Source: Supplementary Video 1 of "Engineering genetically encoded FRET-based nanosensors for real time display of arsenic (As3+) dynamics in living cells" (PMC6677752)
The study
The authors build a sensor for arsenite (As3+) by placing the bacterial arsenic-binding protein ArsR between two fluorescent proteins, ECFP (donor) and Venus (acceptor). They make variants with different affinities and test them in purified form and in bacteria, yeast and human HEK-293T cells.

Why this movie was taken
It is the yeast live-cell test. Saccharomyces cerevisiae (strain BY4742) expressing the variant SenALiB-676n (ArsR R55I-E56Q) is fixed on a poly-L-lysine coated cover slide and given 10 µM As3+. Confocal imaging: excitation 420/20 nm, emission 485/20 nm (ECFP) and 540/20 nm (Venus). The single panel appears to be a pseudo-coloured Venus/ECFP ratio image; no colour key is given, so which colours mean high or low ratio is not known. The green ellipse, ROI1, is a software-drawn measurement region. The moment of arsenite addition is not marked. The printed clock runs from 0 to about 8 min 37 s, about 4 s per frame. Scale bar 7.5 µm. The text, not a frame label, identifies the cells as yeast.

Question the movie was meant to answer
Does the sensor's ratio signal in yeast cells change over time with arsenite, and if so when and where?

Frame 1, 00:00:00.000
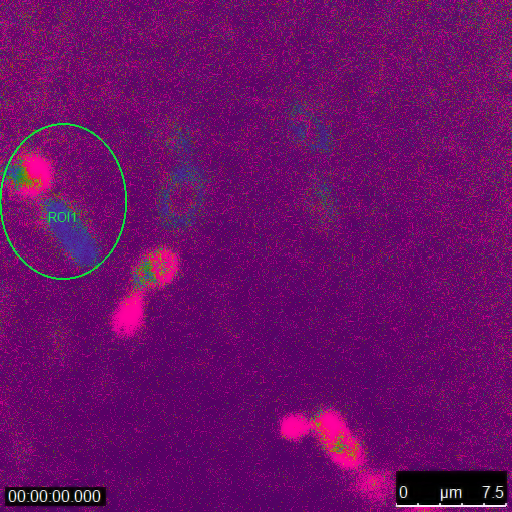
These are budding yeast cells that make SenALiB-676n, a single protein in which the bacterial arsenite-binding repressor ArsR links ECFP to Venus. ArsR normally senses As3+ through cysteine thiols and changes shape when it binds. In the sensor, that movement should alter the distance or orientation of the two fluorophores, and so the energy transfer reported by Venus/ECFP. In yeast, arsenite is known to enter largely through the aquaglyceroporin Fps1 and hexose transporters, while Acr3 exports it and Ycf1 moves its glutathione conjugate into the vacuole. The sensor would therefore follow free intracellular arsenite, the balance of these fluxes.

The cells already differ at clock zero. In ROI1, an elongated cell has a nearly uniform ratio, while the rounder cell touching it, like several cells in the other clusters, sits mostly at a different ratio with a distinct patch to one side. A soluble cytosolic sensor should mix within seconds, so these patches probably reflect vacuoles, overlapping cells, autofluorescence or detector saturation rather than local arsenite. Fainter cells show hollow rings, consistent with a vacuole excluding sensor. Because the addition time and ratio direction are unknown, this is a starting pattern, not a proven arsenite-free baseline; only change within the same cell can indicate binding.

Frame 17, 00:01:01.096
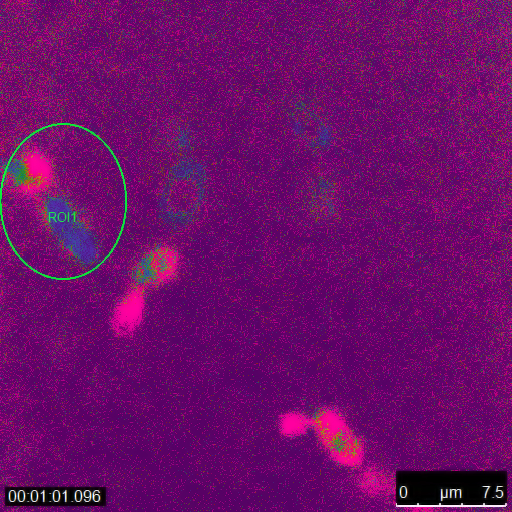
SenALiB-676n shows no lasting cell-wide shift in its first minute, but it does show one brief shared dip. At about 0:40 the off-ratio patch in ROI1's round cell shrinks within one 4-second step, stays small until about 0:48 and is back by 0:52, while the elongated cell keeps its nearly uniform ratio throughout. The sensor-free background becomes less speckled and recovers at the same times, so focus or background light probably moved, and this is not arsenite arriving and leaving. If arsenite is already present, free As3+ in the cytosol has probably not risen enough to move the sensor visibly. Entry through the membrane is probably slower than binding, and thiols such as glutathione, along with Acr3 export, could hold the free pool down. Arsenite may equally not have been added yet.

The upper cell of the middle pair is the one candidate for a slower change: its off-ratio patch looks broader, and scattered off-ratio spots appear in its other half. Much of this comes within the first 12 seconds, and the cells drift slightly together, so a small focus change could explain it. The patches return to the same sides of their cells after the dip, which argues against a freely diffusing arsenite gradient and favours fixed cell structure, overlap or a detection effect.

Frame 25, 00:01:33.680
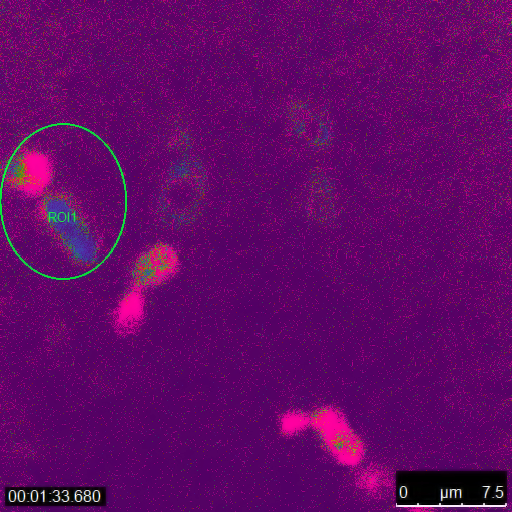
The sensor ratio holds steady from 1:01 until about 1:29, then shifts in several cells within a single 4-second step. In ROI1, the round cell's off-ratio patch shrinks as the ratio of its main body spreads across it. The same happens in the upper cell of the middle pair and in the lower cluster's patch. The elongated cell keeps its own ratio in its core, but its rim becomes mixed and the core looks narrower.

This could be the first step of SenALiB-676n binding As3+, but the speckle of the cell-free background halves in the same frame, and no sensor is there. Arsenite uptake through Fps1 and hexose transporters should also build up gradually and at different rates between cells. A disturbance with a change in focus or background light is therefore more likely. It is deeper than the dip at 0:40 but of the same kind, so it need not mark the addition. Liquid being added remains a guess; in a sister experiment with a peroxide sensor in the same yeast strain, the ligand was added after about 1 minute of scanning [PMC7760702]. A true response should keep growing inside cells. The patch broadening suggested earlier has reversed in this step, so it was probably not a response.

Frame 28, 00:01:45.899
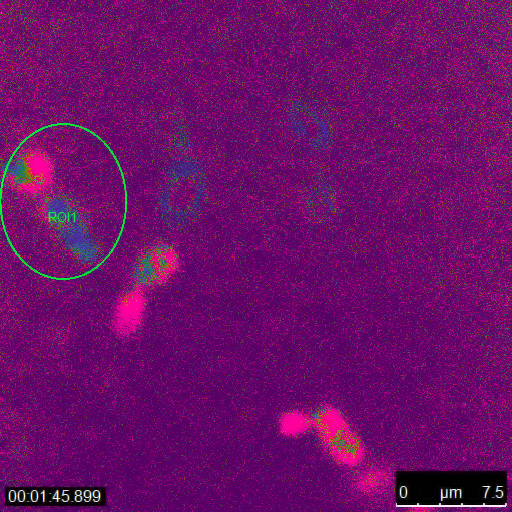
ROI1's elongated cell now departs from its neighbours. The part of its core that reads at its starting ratio falls from about four fifths at 1:33 to two fifths at 1:41, and recovers only to half by 1:45. The rest steps to the ratio levels seen in the round cell's side patch. Meanwhile the round cell's patch widens back to its size before the step, the patches in the middle pair's upper cell and the lower cluster return too, and the hollow cells' rings become clearer. The sensor-free background also regains its earlier speckle, so the shared step at 1:33 looks like a disturbance that is settling. For those cells, reversal of As3+ binding this soon would need free arsenite to fall quickly through Acr3 export or thiol capture, which is unlikely with 10 µM outside.

The elongated cell doesn't return with the background, so something in this cell or its plane has changed. This could be early arsenite binding to SenALiB-676n, with uptake differing between cells. A slight tilt of the cell, loss of sensor signal or bleaching would look similar. The lower cell of the middle pair scarcely changes, perhaps because its ratio is at the display limit.

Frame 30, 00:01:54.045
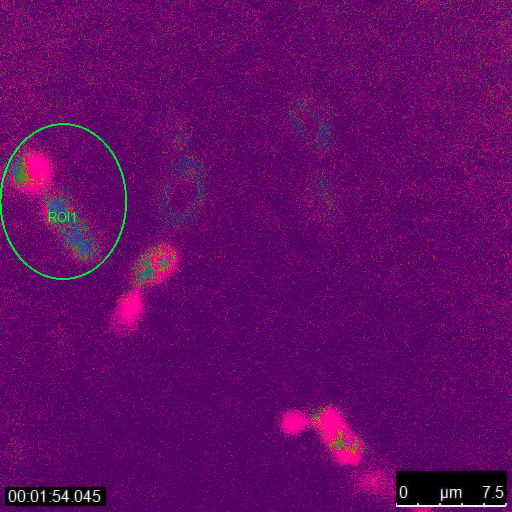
The sensor ratio shifts again in several cells, mostly within the last 4 seconds, and in the same direction as at about 1:33. In ROI1's round cell the main-body ratio spreads and the off-ratio patch narrows; the upper cell of the middle pair and the lower cluster do the same more weakly. The patches have now shrunk, widened and shrunk within about 25 seconds. Free arsenite would have to rise, fall and rise again in separate cells together, which uptake and Acr3 export are unlikely to produce, so the single settling disturbance I proposed no longer fits; repeated changes in focus or background light fit better. The background's speckle and the hollow cells' rings also weaken, and the middle pair's lower cell blurs at its far end.

The elongated cell looks more uniform at 1:50, then more mixed than before, with a wider off-ratio rim. Its drift is therefore not steady, but its repeated return to a mixed ratio keeps slow binding of As3+ to SenALiB-676n possible.

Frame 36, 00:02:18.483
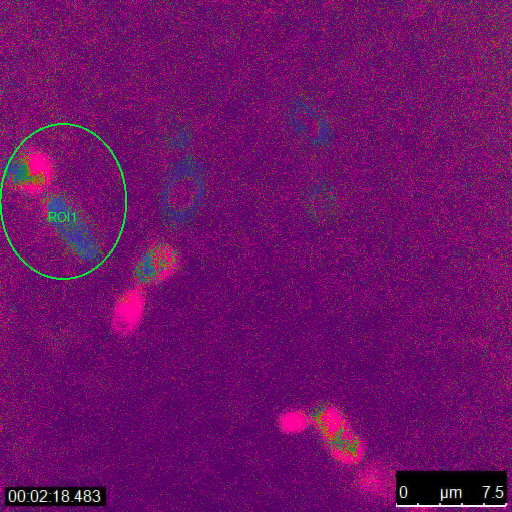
The round cells still show no lasting sensor response, but ROI1's elongated cell keeps part of its change. It stays mixed until about 2:02, then recovers unevenly, and by 2:18 its off-ratio rim has thinned. The recovery is incomplete: only about two fifths of its core reads at the starting ratio, against four fifths at 1:29, although the sensor-free background is now at least as speckled as it was then. A shared background swing can't explain that remainder. Slow As3+ binding to SenALiB-676n could, and so could bleaching or a small change in the plane through this cell.

The off-ratio patches in ROI1's round cell and the middle pair's upper cell broaden at about 2:06, ease slightly, then broaden again at 2:18, when the lower cluster follows. Export by Acr3 could lower free arsenite, but its known induction through Yap8 usually takes longer and should not synchronise separate cells. The background becomes more speckled in the same final step and the hollow cells' rings sharpen, so focus or background light probably changed again. Those rings persist, still consistent with sensor-containing cytosol around a vacuole.

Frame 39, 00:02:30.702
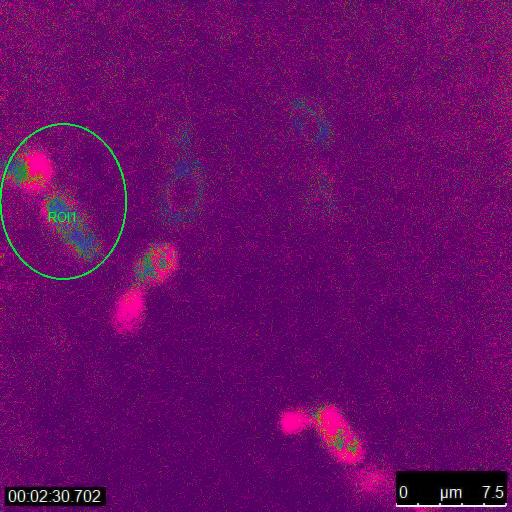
The sensor ratio moves again in several cells together, on top of the change that ROI1's elongated cell has kept. Little changes until about 2:26. Then, within 4 seconds, the main-body ratio spreads in ROI1's round cell and the lower cluster as their off-ratio patches shrink, and the patch in the middle pair's upper cell breaks up. The elongated cell becomes more mixed in the same step, which undoes part of its recovery.

A shared shift in one direction is what As3+ binding to SenALiB-676n could produce. However, the sensor-free background also becomes less speckled and the hollow cells' rings weaken, as at about 1:54, so focus or background light remains the likelier cause of the step. The elongated cell moves with its neighbours here, and its faint rim may simply be more easily swayed by background than the sensor-rich cells. The swing isn't its whole story: only about a third of its core now reads at the starting ratio, whereas about four fifths did when the background was equally quiet before 1:29. The neighbours' patches show no such loss, so any arsenite response at this point is confined to one cell.

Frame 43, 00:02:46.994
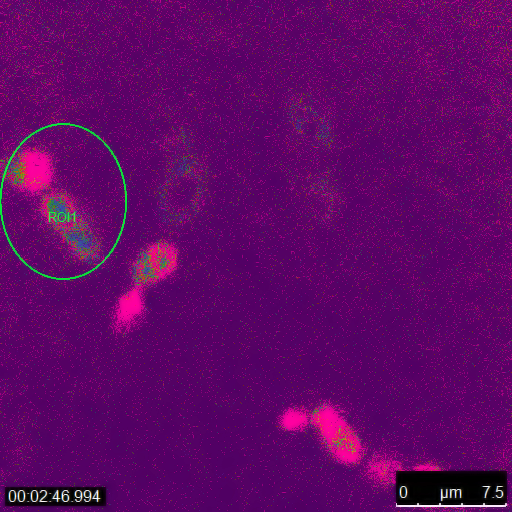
The sensor ratio shifts once more across cells, further than at 2:30, but the sensor-free background also falls to its quietest so far, so the greater depth is not evidence for arsenite. SenALiB-676n first wavers, with the off-ratio patch in ROI1's round cell and the hollow cells' rings clearer at about 2:34 to 2:38. Most of the change then comes in the last 4 seconds: that patch and the lower cluster's shrink below their 2:30 extent, and ROI1's elongated cell becomes more mixed, keeping its original ratio mainly in a broken core.

The background's speckle nearly halves and the rings fade in that same step, so focus or background light explains the jump more simply than As3+ binding. Slow binding could still add a drift beneath the swings in the elongated cell, whose core is more mixed than when the background was nearly as quiet at 1:37. At the lower cluster's far end, the faint cell moves within one 4-second step at about 2:38 and another comes into view beside it, while the cell they adjoin hardly moves, so these are probably loosely held cells. Only persistence beyond the next reversal would favour arsenite.

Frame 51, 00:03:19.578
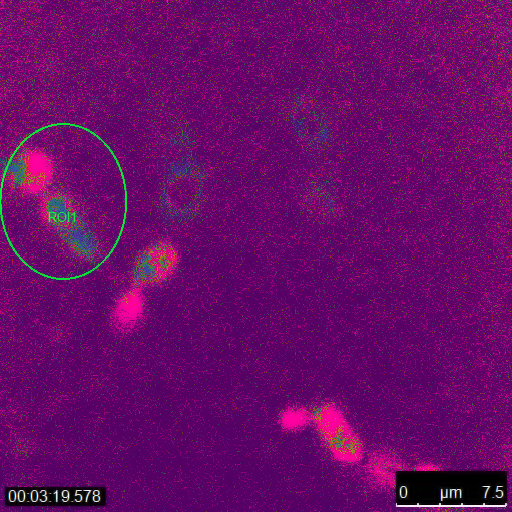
The sensor's larger shift at 2:46 does not last, so it fails the persistence test I set for an arsenite response. In ROI1's round cell the off-ratio patch regrows by 2:59, ROI1's elongated cell regains much of its original ratio by 3:03, then both ease back slightly before recovering again by 3:19. The lower cluster's patch also becomes clearer by the end. As3+ could leave SenALiB-676n if free arsenite fell, but repeated efflux and re-entry in step across separate cells remains implausible. The sensor-free background and the hollow cells' rings strengthen and weaken alongside these changes, again favouring focus or background light.

The recovery is uneven: the elongated cell keeps a mixed rim, especially at its end next to the round cell, and the middle pair's upper cell stays mixed. Slow arsenite binding could leave such a residue, but so could unequal bleaching of ECFP and Venus, or dim edges being swayed by background.

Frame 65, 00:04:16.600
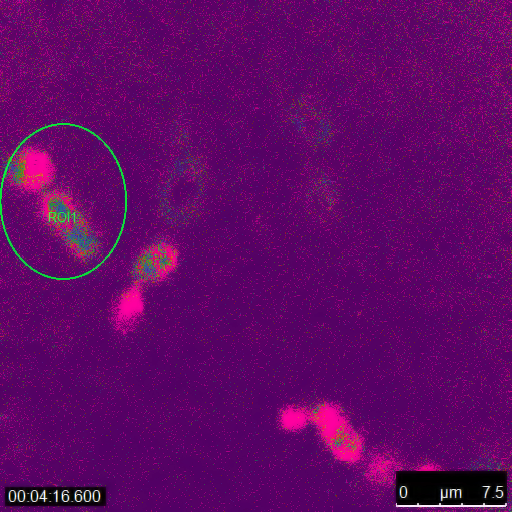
The sensor still swings back and forth, and its recovered states allow a fair test for arsenite. SenALiB-676n in ROI1's elongated cell and the round cell's off-ratio patch first recover further, to a peak at 3:35, then drop at 3:39, recover by 3:56, ease at about 4:04 and recover again by 4:12. At 4:12 the elongated cell reads almost as it did at 3:23, when the sensor-free background was equally speckled, and the round cell's patch is no smaller. Little As3+-dependent change therefore accumulated in those 50 seconds. A slow rise would be reasonable: in other work, glucose and other sugars inhibit arsenite uptake through hexose transporters, and Hog1 restricts entry through Fps1 [PMC3317726].

The larger shift comes in the single step from 4:12 to 4:16. The round cell's patch shrinks to a thin edge, the lower cluster's patch falls to about half, and the elongated cell gains a mixed rim along its sides and far end, keeping its original ratio in a patchy core. The background quietens and the hollow cells' rings fade together with it, so focus or background light probably contributes most. Arsenite binding remains possible, pending the next recovery.

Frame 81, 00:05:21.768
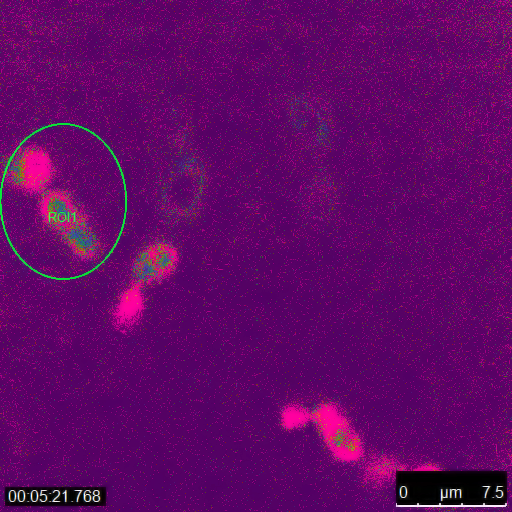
SenALiB-676n now holds its shifted ratio longer than before, but so does the sensor-free background, which limits what the hold says about arsenite. ROI1's elongated cell and the round cell's off-ratio patch recover only partly at 4:28, then shift again by 4:36. The elongated cell keeps a wide mixed rim until about 5:17, with its original ratio confined to two patchy cores, and the background stays at its quietest so far over the same 40 seconds. By 5:21 the background is more speckled again, the cores are slightly clearer and the round cell's patch has regrown a little. At the same background level, both cells are modestly more shifted at 5:21 than at 4:28.

Gradual As3+ entry outpacing export and thiol capture could leave that small residue. However, a freely mixing sensor should shift throughout the cytosol, not mainly at the rim, and dim edges should be the first to change if sensor bleaches or focus drifts. The middle pair's upper cell goes the other way: an off-ratio core grows in the half that began at the main-body ratio, so the cells share no single direction. The lower cluster changes little and the middle pair's lower cell scarcely at all, perhaps because they sit near the display limit.

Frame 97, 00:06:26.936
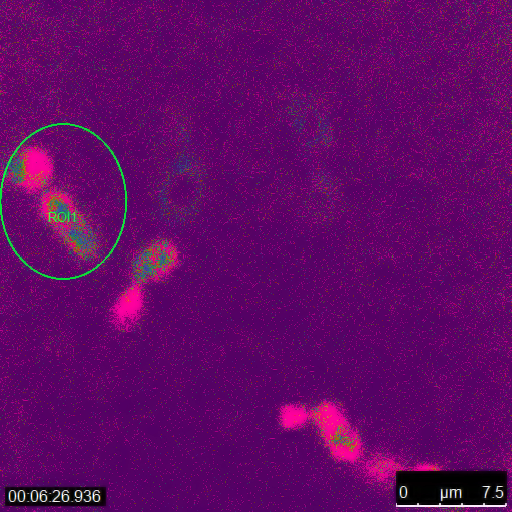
SenALiB-676n swings three times in this minute and ends with no net shift, so the arsenite case weakens. ROI1's elongated cell recovers slightly at 5:25 to 5:29, falls to its most mixed at 5:50, recovers at 5:58 to 6:02, shifts again from 6:06 to 6:14, and by 6:26 its far half has regained much of its original ratio. ROI1's round cell follows, ending with a broader, clearer off-ratio patch. At 6:26 the elongated cell reads about as it did at 5:21, with the sensor-free background equally speckled.

As3+ held by several ArsR cysteines would have to leave the sensor in both cells within about 12 seconds, while arsenite remained outside. The background quietens and becomes more speckled with each swing, so focus or background light explains the timing better.

The elongated cell still keeps a mixed rim at the end beside the round cell, as it did at 3:19. A small arsenite response could lie beneath the swings, but unequal bleaching of ECFP and Venus could leave the same residue. The middle pair's upper cell continues the opposite way, its newer off-ratio core growing clearer, perhaps as a vacuole or the focal plane moves.

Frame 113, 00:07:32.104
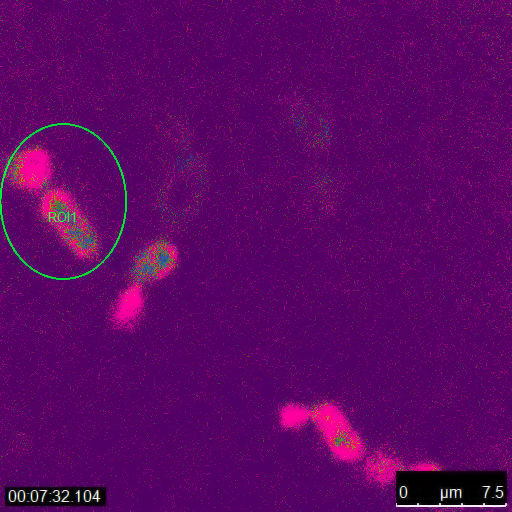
SenALiB-676n swings again in ROI1 and ends more shifted, but the sensor-free background ends quieter too, so this adds little support for arsenite. The elongated cell recovers to its clearest at 6:35, its far-end rim shifts by 6:43, and it recovers again at 6:55 before falling at 6:59. It reaches its most shifted state so far at 7:19, then eases slightly by 7:32, leaving a nearly continuous rim around patchy cores. The round cell's off-ratio patch returns clearly at 6:35 and 6:55, only slightly at 7:11, and then thins.

Gradual As3+ uptake exceeding Acr3 export and thiol capture could produce a residue, but a fair comparison shows none in this interval: at 7:32 the elongated cell reads about as it did at 5:05, when the background was equally quiet. The middle pair's upper cell keeps its off-ratio core in the half that lacked one at the start, and it looks slightly clearer by the end. Its uptake or sensor level may differ, but a core that grows while its neighbours' shrink points more to internal structure or focal plane than to shared arsenite entry. The rim-first pattern in the elongated cell still fits focus change or unequal bleaching of ECFP and Venus better than a freely mixing sensor binding arsenite.

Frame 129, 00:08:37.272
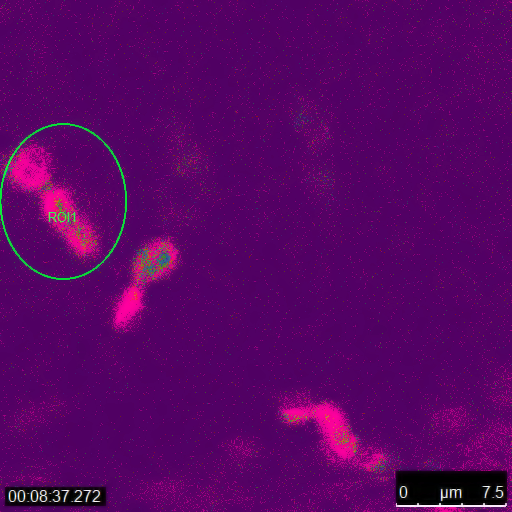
SenALiB-676n in ROI1's elongated cell ends in its most shifted state, and its swings recover less each time. Its original-ratio cores clear briefly at 7:44, shrink at 7:56, return more weakly at 8:04 to 8:08 and weaker still at 8:25, and are almost gone at 8:37. A slow drift would do this if As3+ entry gradually outpaced Acr3 export and thiol capture. However, the sensor-free background falls with each step to its quietest of the movie, so the final depth can't be separated from the shared change.

Bleaching or sensor loss is a strong alternative. ROI1's round cell loses nearly all of its off-ratio patch, and from about 7:56, and more clearly by 8:16, its main body becomes grainy with background-like specks. That is a step beyond its starting ratio toward the background reading, which suggests weakening signal. The middle pair's upper cell still holds a distinct off-ratio core, in the half that began without one, inside a broader rim.

The last frame is a poor endpoint: in the final 4 seconds the lower cluster changes shape and blurred patches appear nearby, so cells or focus probably moved. The movie therefore shows a gradual, uneven ratio change, but without a marked addition or untreated cells it can't show that arsenite caused it.

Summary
In yeast, free As3+ reflects uptake, known to occur through Fps1 and, mainly without glucose, hexose transporters [PMC3317726], against Acr3 export, thiol capture and vacuolar storage. When ArsR in SenALiB-676n binds As3+, its shape change should alter energy transfer from ECFP to Venus. At 0:00 the cells already differ: ROI1's elongated cell has a nearly uniform ratio, unlike most of its round neighbour. Apart from a shared dip at 0:40, little changes before 1:29. From 1:33 several cells shift and recover together, repeatedly and in step with the sensor-free background. Beneath these swings the elongated cell's core begins to lose its starting ratio between 1:33 and 1:54 and never fully regains it, even when the background does. By 8:37 most of this cell has reached the ratio most of its neighbour started with. The neighbour's side patch shrinks, mostly as the background quietens. The middle pair's upper cell goes the other way, with a distinct core at 8:37 in the half that lacked one at 0:00.

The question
Partly. The ratio display changes over time, most clearly in ROI1's elongated cell: compare 1:29, 1:45, 2:46, 5:21 and 8:37. Most of the swings follow the background and are probably not arsenite. The elongated cell also has a change that they don't explain: with the background equally speckled, about four fifths of its core reads at the starting ratio at 1:29 and half at 1:45. That residue grows up to about 5:21 and little from then until 7:32; the final fall comes with the quietest background. The round cell's patch shows no such steady residue. Across the round cell the display runs from the patch through the main body to the background, and the elongated cell moves along the same series toward the background reading. Without a colour key, we can't say whether this is the ratio change expected on As3+ binding. The movie doesn't show that arsenite caused it: addition is unmarked, there are no untreated cells, and focus, background and probably signal change too. The purified sensor's ratio is reported to change by only about 10% [PMC8470949], so small drifts could mimic or hide a response. The elongated cell's lasting change can be timed, but a response to arsenite can't.

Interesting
1. ROI1's elongated cell and the faint hollow cells start at a similar ratio, unlike the stronger clusters. Sensor level, Venus maturation, cytosolic pH or viability could differ, or autofluorescence could dominate dim cells. I'm confident of the difference, not its cause. Separate ECFP and Venus images, sensor-free cells and a viability dye would test this.

2. The middle pair's upper cell slowly gains a core while ROI1's elongated cell loses its own. This core hardly follows the background swings, so it is probably real. Neighbours might differ in arsenite uptake or export, but a moving vacuole or changed focal plane is equally plausible. I'm confident of the contrast and unsure of its meaning. Z-stacks with a vacuole dye, then *fps1*Δ and *acr3*Δ cells, could separate these.

3. The hollow cells' rings, consistent with cytosol around a vacuole, fade with the background and are nearly gone by 8:37, when the round cell also turns grainy. Bleaching, defocus or sensor loss could explain this; YFP acceptors are prone to bleaching [PMC5607329]. In the paper's other movie, cells fade along the same display levels from the first frames against a steady background, so a smooth fall in this display needn't have a marked onset. I'm confident they fade, with low confidence in any cause. Untreated time courses, autofocus and an arsenite-insensitive sensor would help.

